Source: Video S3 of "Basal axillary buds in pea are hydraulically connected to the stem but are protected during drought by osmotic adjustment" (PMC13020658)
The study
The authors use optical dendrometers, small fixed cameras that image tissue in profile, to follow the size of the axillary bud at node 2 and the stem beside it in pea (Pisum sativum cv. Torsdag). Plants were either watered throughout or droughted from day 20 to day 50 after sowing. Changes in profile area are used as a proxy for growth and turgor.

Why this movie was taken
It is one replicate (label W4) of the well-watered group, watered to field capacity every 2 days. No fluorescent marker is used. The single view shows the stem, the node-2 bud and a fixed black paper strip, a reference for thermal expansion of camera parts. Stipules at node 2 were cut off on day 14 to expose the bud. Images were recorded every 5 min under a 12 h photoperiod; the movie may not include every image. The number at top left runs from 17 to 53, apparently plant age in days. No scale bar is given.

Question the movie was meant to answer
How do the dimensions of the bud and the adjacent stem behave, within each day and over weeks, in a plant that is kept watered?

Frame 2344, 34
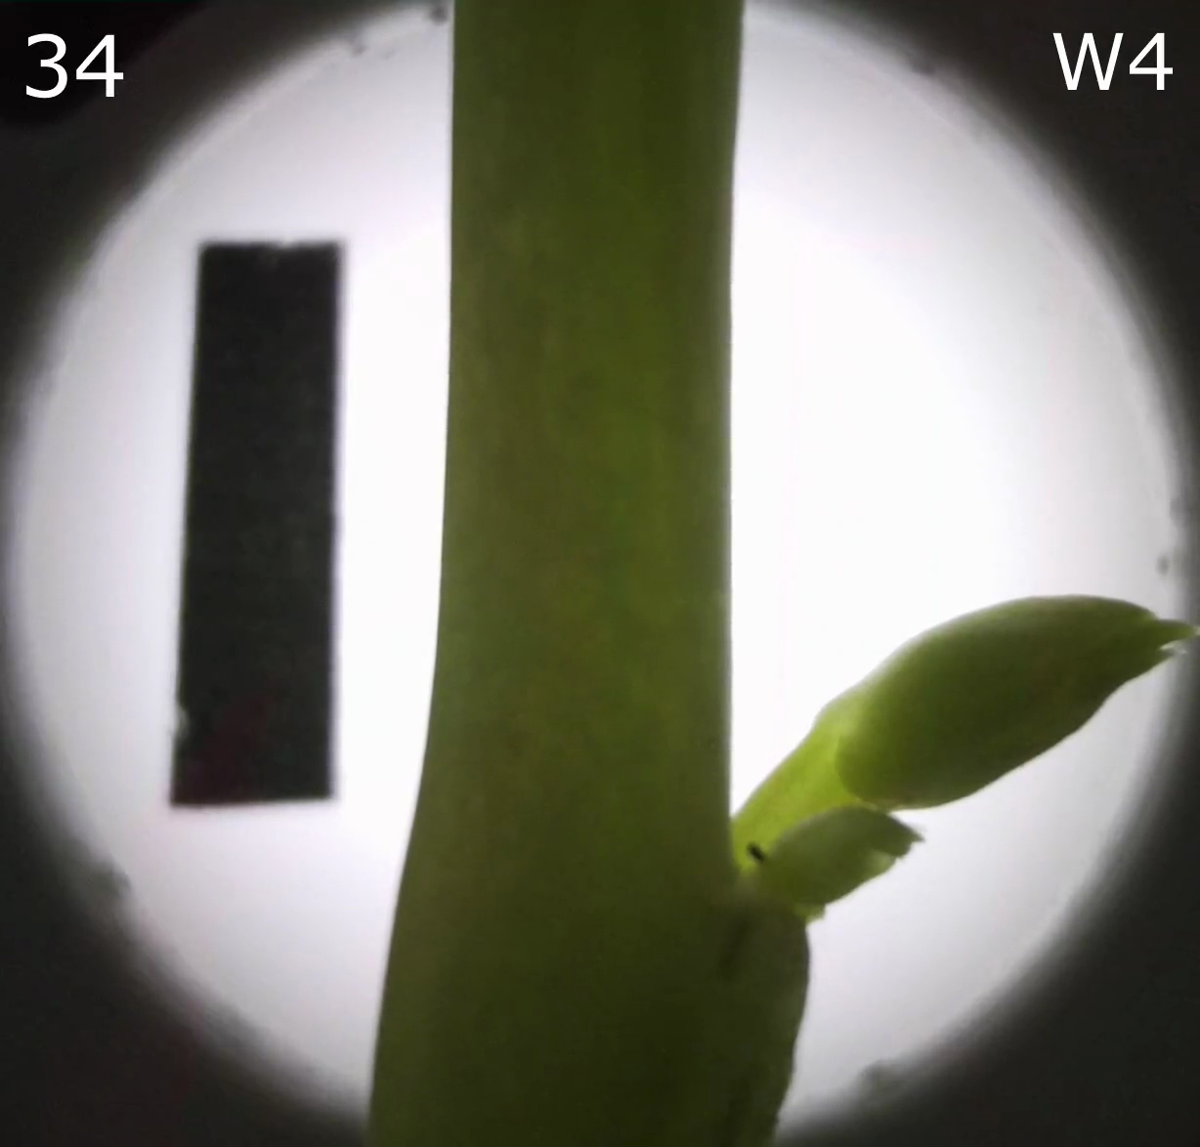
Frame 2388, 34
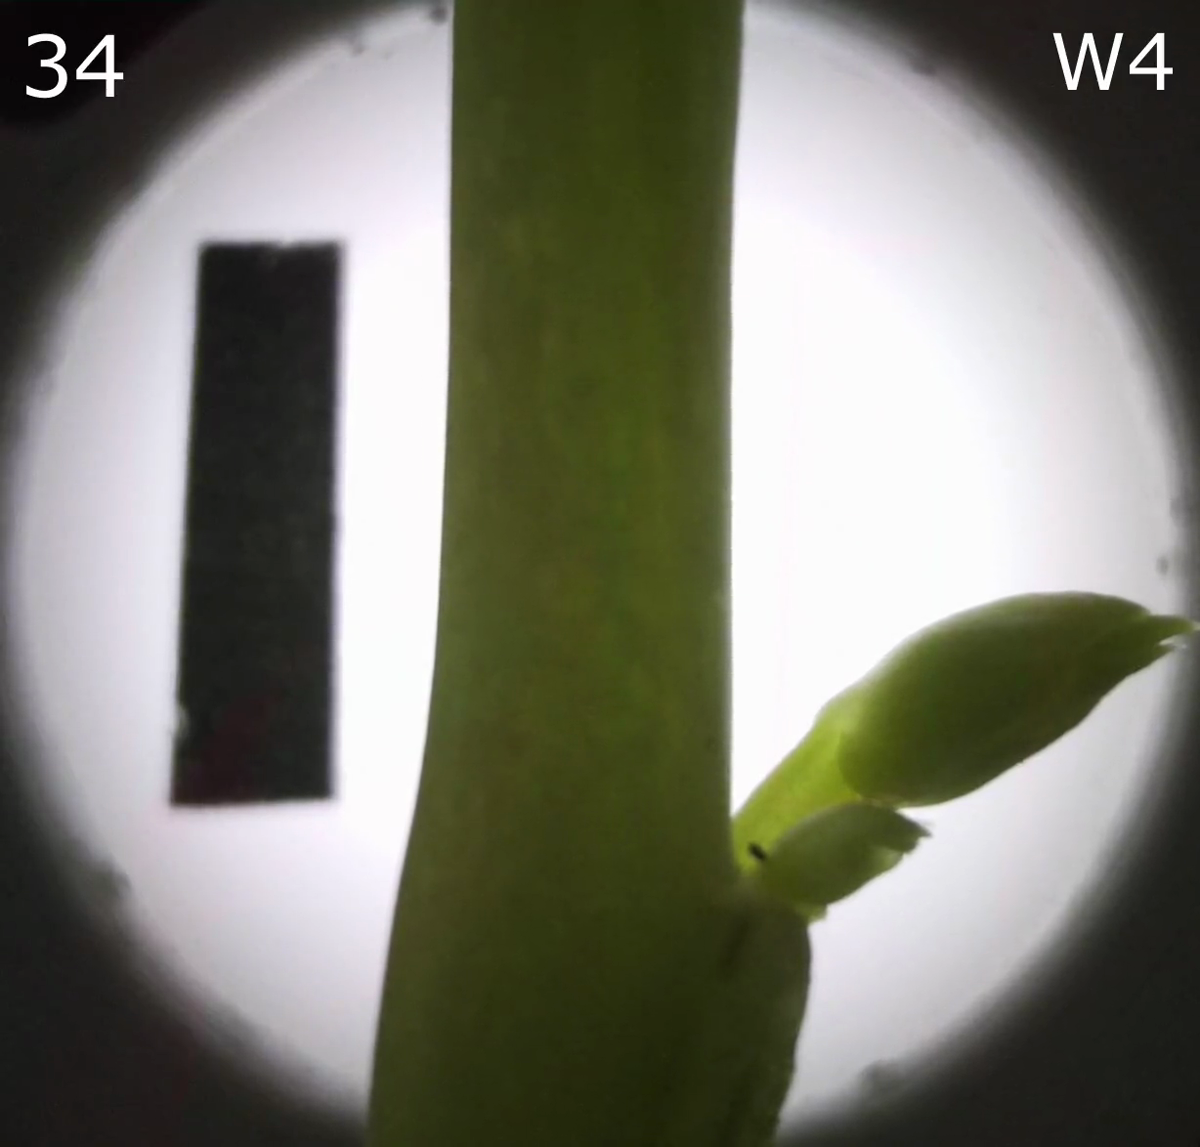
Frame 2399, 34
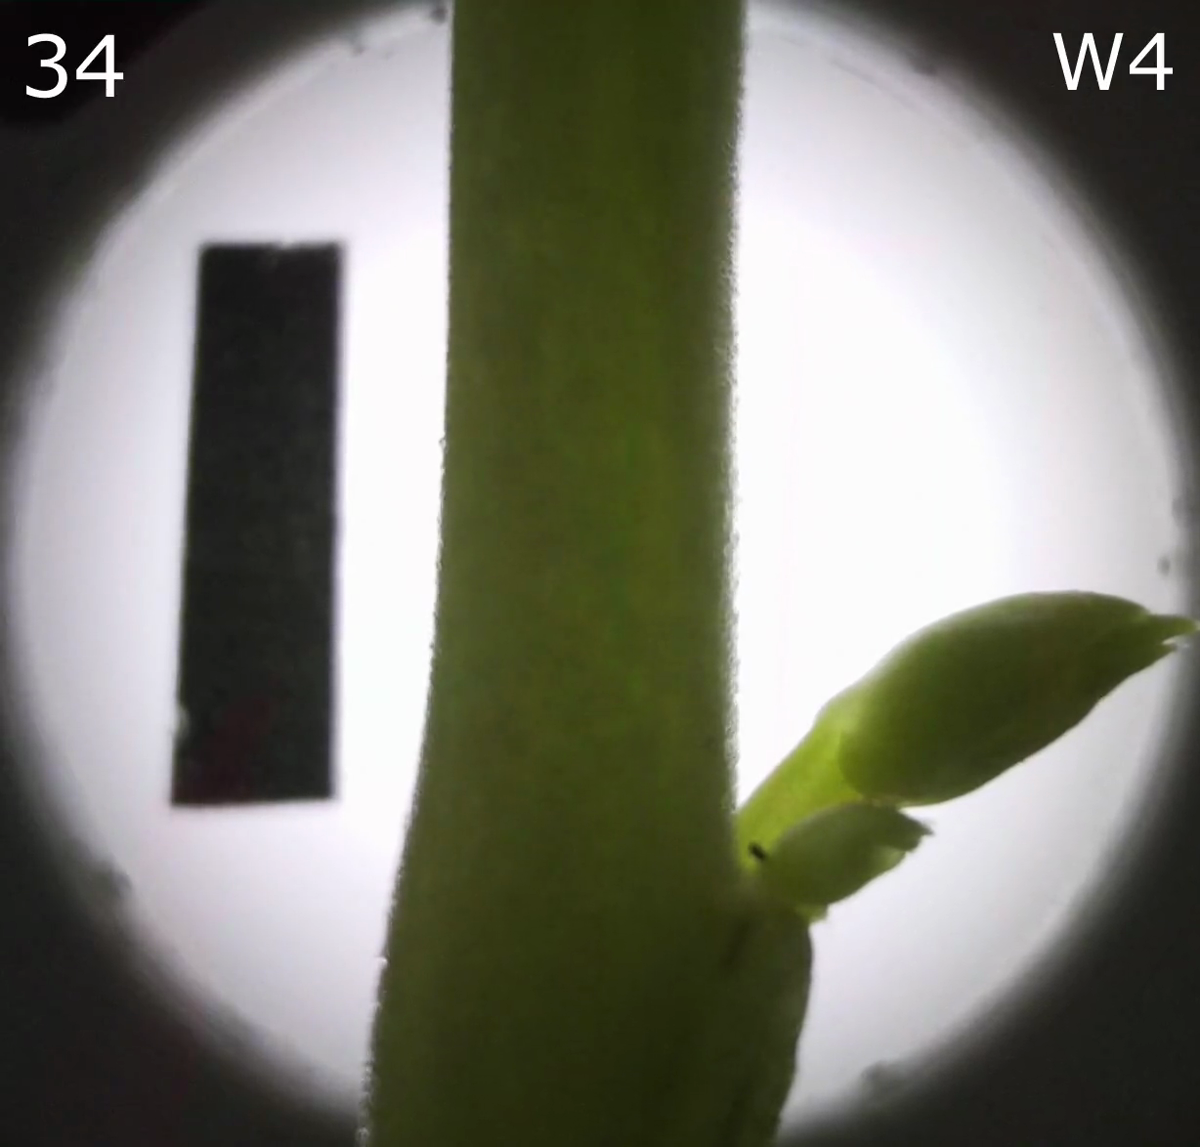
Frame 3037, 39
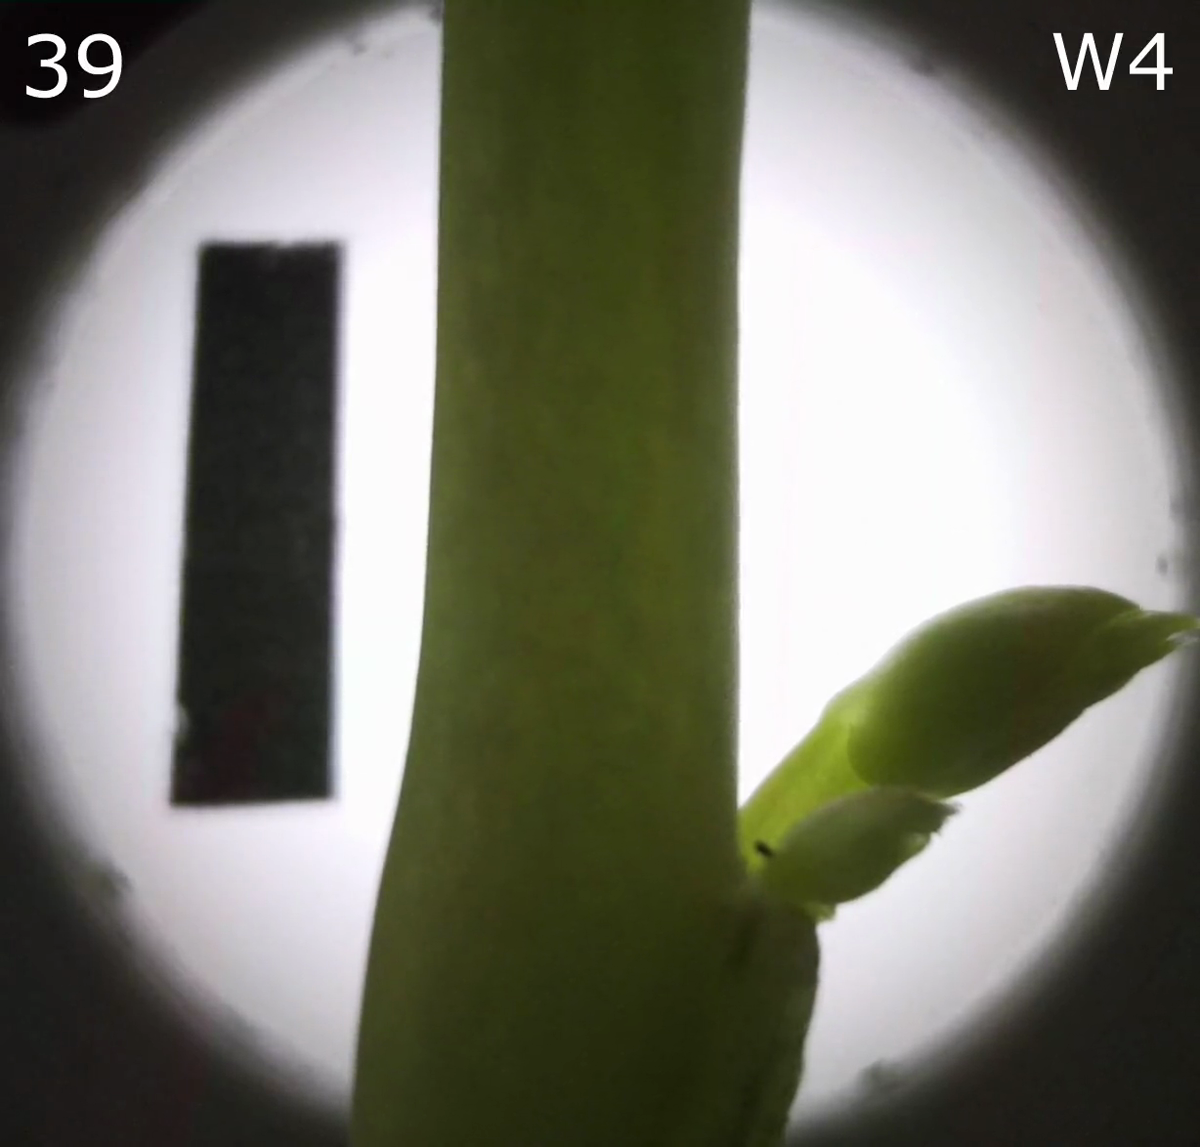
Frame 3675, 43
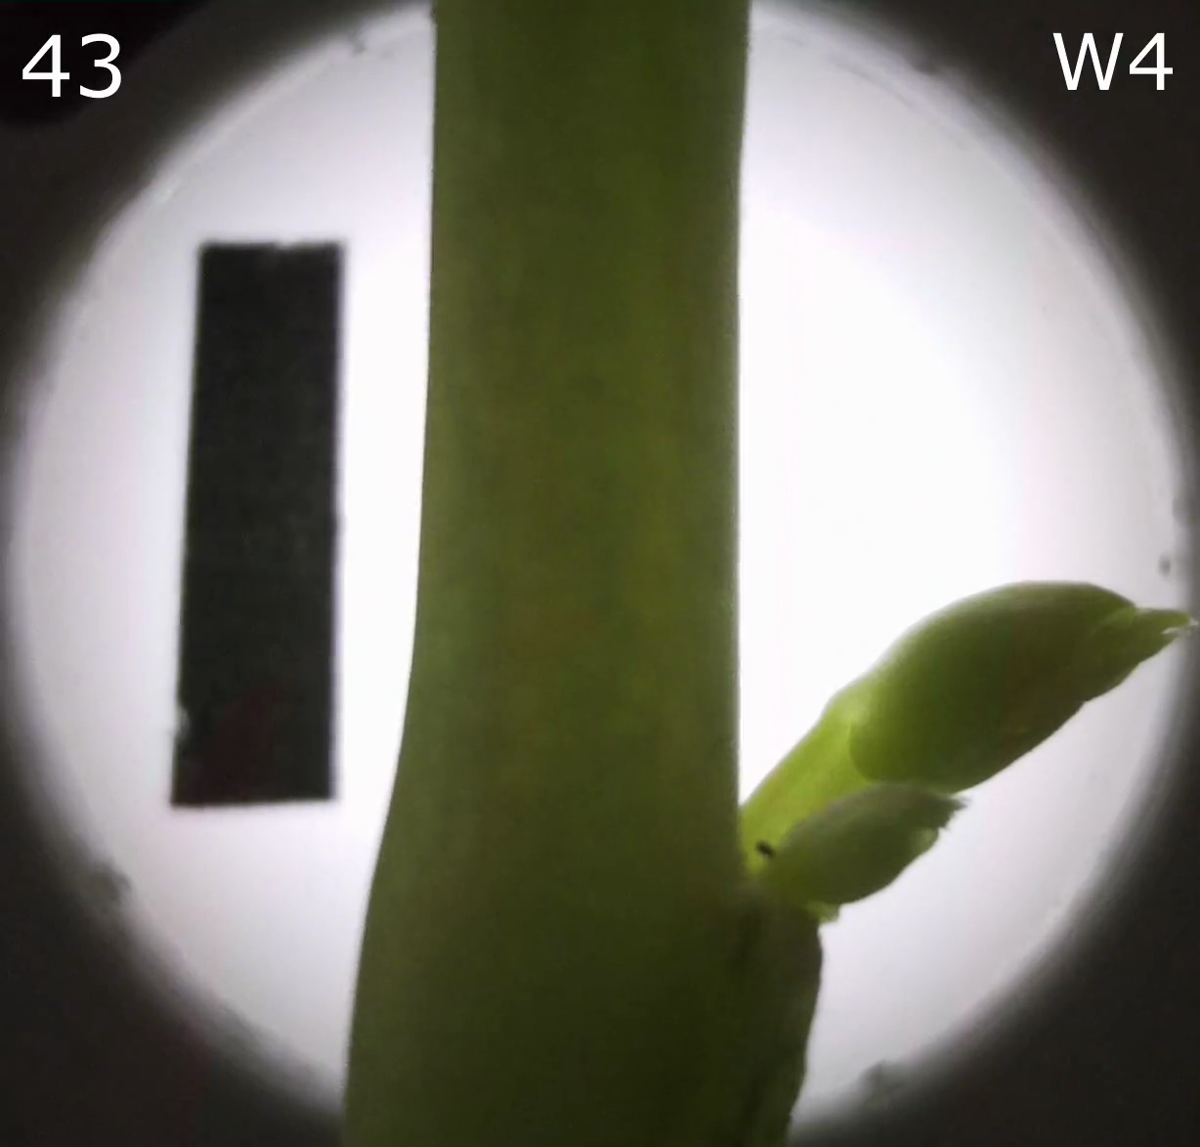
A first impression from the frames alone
The bud loses its daily shrinkage for about a week while the stem keeps its own, then regains it. Seen: the bud profile falls by about 2% at midday on days 20-23, hardly at all on days 35-42 (at most about 0.5% on days 34-39), and by about 2% again from day 44. The stem still narrows by about 0.3-0.8% in the light on days 39-43. Inference: the bud is temporarily buffered from the stem's water status. Possible causes are higher hydraulic resistance at the bud junction, a larger phloem contribution to its water, osmotic adjustment or lower bud transpiration. Re-coupling at about the time net stem growth ends may be coincidence. Some of the loss could be an artefact, because the bud tip lies at the edge of view for part of this period.

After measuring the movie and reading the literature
A pea bud nearly stops shrinking by day
In one well-watered pea plant, a side bud that had shrunk each day along with its stem showed almost no daily shrinkage for about eleven days after a growth spurt, while the stem kept narrowing every day; part of the shrinkage returned later, unevenly, and the cause is unknown.

Three limits come first. This is one plant. The camera-magnification check failed its positive control. No lag, osmotic, wall, phloem or dye test is available for this bud.

A pea stem narrows by day as leaves draw water and refills at night, and an attached bud normally does the same. The first reader reported that the W4 bud lost this rhythm and then regained it. I measured only the swollen bud body, which stays in view, and the stem above.

The loss is there. On 5 of 5 early days the bud lost 0.73-1.04% of its width. On 11 of 11 days at frames 2292-3667 it changed by no more than 0.20%, while the stem narrowed on all 11. The stem's swing in pixels was unchanged. Thresholds from 70 to 190 agree, but extreme ones leave 0.3-0.45 px of shrinkage, and bud area keeps 0.1-0.3%. The tip leaving the view is not the cause.

How complete the loss is remains open. The paper strip also appears about 1 px wider by day. Correcting for it as the authors do leaves about 0.8% bud area shrinkage against 2.2% early, a fall of about 60%.

The return is uneven. The bud shrank by at least 0.6% on 2 of 8 late days, and W2's bud and stem dipped on both. Dips about two days apart fit the watering interval, but watering times are unknown. Against a simple strong-demand account, a stem swing of 0.76% at frame 3392 brought only 0.20% in the bud, while 0.80% at 4492 brought 0.62%; whole-bud fits also show more swing on ordinary late days. Some responsiveness probably returned.

It did not repeat in 0 of 3 usable movies. W5 kept its rhythm on 5 of 5 comparable days; D4 and D5, droughted, kept theirs. W2 was confounded and its bud and stem were both quiet at frames 3000-3700, so lower demand in those weeks may contribute. D2 was unusable.

The paper plots the W4 trace in Fig. 1b without discussing this; its lag test used droughted plants in one early week. Figs 2-4 were not viewed, and Fig. S1 could not be opened. Plum fruit lose their daily size cycle late in development. What may be new is a single bud example with partial return; five searches found none. Its cause is untested.

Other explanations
1. Tip leaving the view: against, body-only chords show the same loss. Sole cause below 0.05.
2. Optical edge shift or thermal effect hiding shrinkage: the strip widens about 1 px in every window, so it cannot alone create the change between windows, but it can turn a residual shrinkage into zero. The strip widens 1.0 px of 150 and lengthens only about 0.3 px of 560 at threshold 110, which argues against uniform magnification, but the height result depends on threshold (from +1.2 to -1.6 px). Partial contribution 0.4.
3. Growth in the light masking shrinkage: plausible at frames 1740-2300; later the chord is nearly flat (about 160 px after frame 3000) and the swing is still absent. 0.1.
4. Lower water demand in those weeks: for, the stem swing in percent falls from 0.78 to 0.44-0.50 and W2 is also quiet at frames 3000-3700; against, the stem swing in pixels is unchanged, stem is -0.47 to -0.66% at frames 2292-2842 with no bud response, and W5 keeps its swing. Contribution 0.3, sole cause 0.1.
5. Higher resistance at the bud junction: would damp and delay; the bud dips on the same days as deep stem dips, but lag was not measured and sampling is about 94 min. 0.15.
6. Phloem-dominated supply, as in ripening fruit: fits in kind, untested. 0.25.
7. Osmotic or wall change: fits, untested; bud osmotic potential was measured only in other plants. 0.3.

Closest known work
PMC8136697 (opened at passages), nearest in kind: plum fruit shrink by day and expand by night in stage II and early stage III; the pattern almost disappears in late stage III as xylem inflow falls to 25%. Same: an organ loses its daily size cycle during development. Different: fruit, tested by girdling, no return reported in the passages read. PMC13020658 (opened, source): same trace plotted, synchronous bud-stem oscillation in droughted plants, osmotic adjustment; the W4 change is not discussed. PMC5444433 (opened at passages): grape berry switch from xylem to phloem import; candidate mechanism only. PMC9467656: abstract seen, not opened. PMC2876013 (kiwifruit): not available. Five searches found no bud case. Left as new: an untested, single-plant example in a vegetative axillary bud, with a partial return.

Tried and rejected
Dust-patch phase correlation for camera magnification gave about 0 px, but the same method on the paper edge gave -0.04 px where edge fits give about 1.4 px: failed control, not used. The 144-frame day of a check was replaced by 137.5. Bud chords in D2 and early D5 were unreliable, and W2's bud moves through its scan lines. Stem widths in W5 (opposite sign in both), W2 and late D4 were spoiled by glossy edges or jumps, so no bud-to-stem ratio is claimed for W5. W2 stem was remeasured at a higher threshold. Whole-bud area is secondary because of tip clipping. A check gave no output and was replaced by checks. Lag was not measured. Checks partly served only for timing and setup.

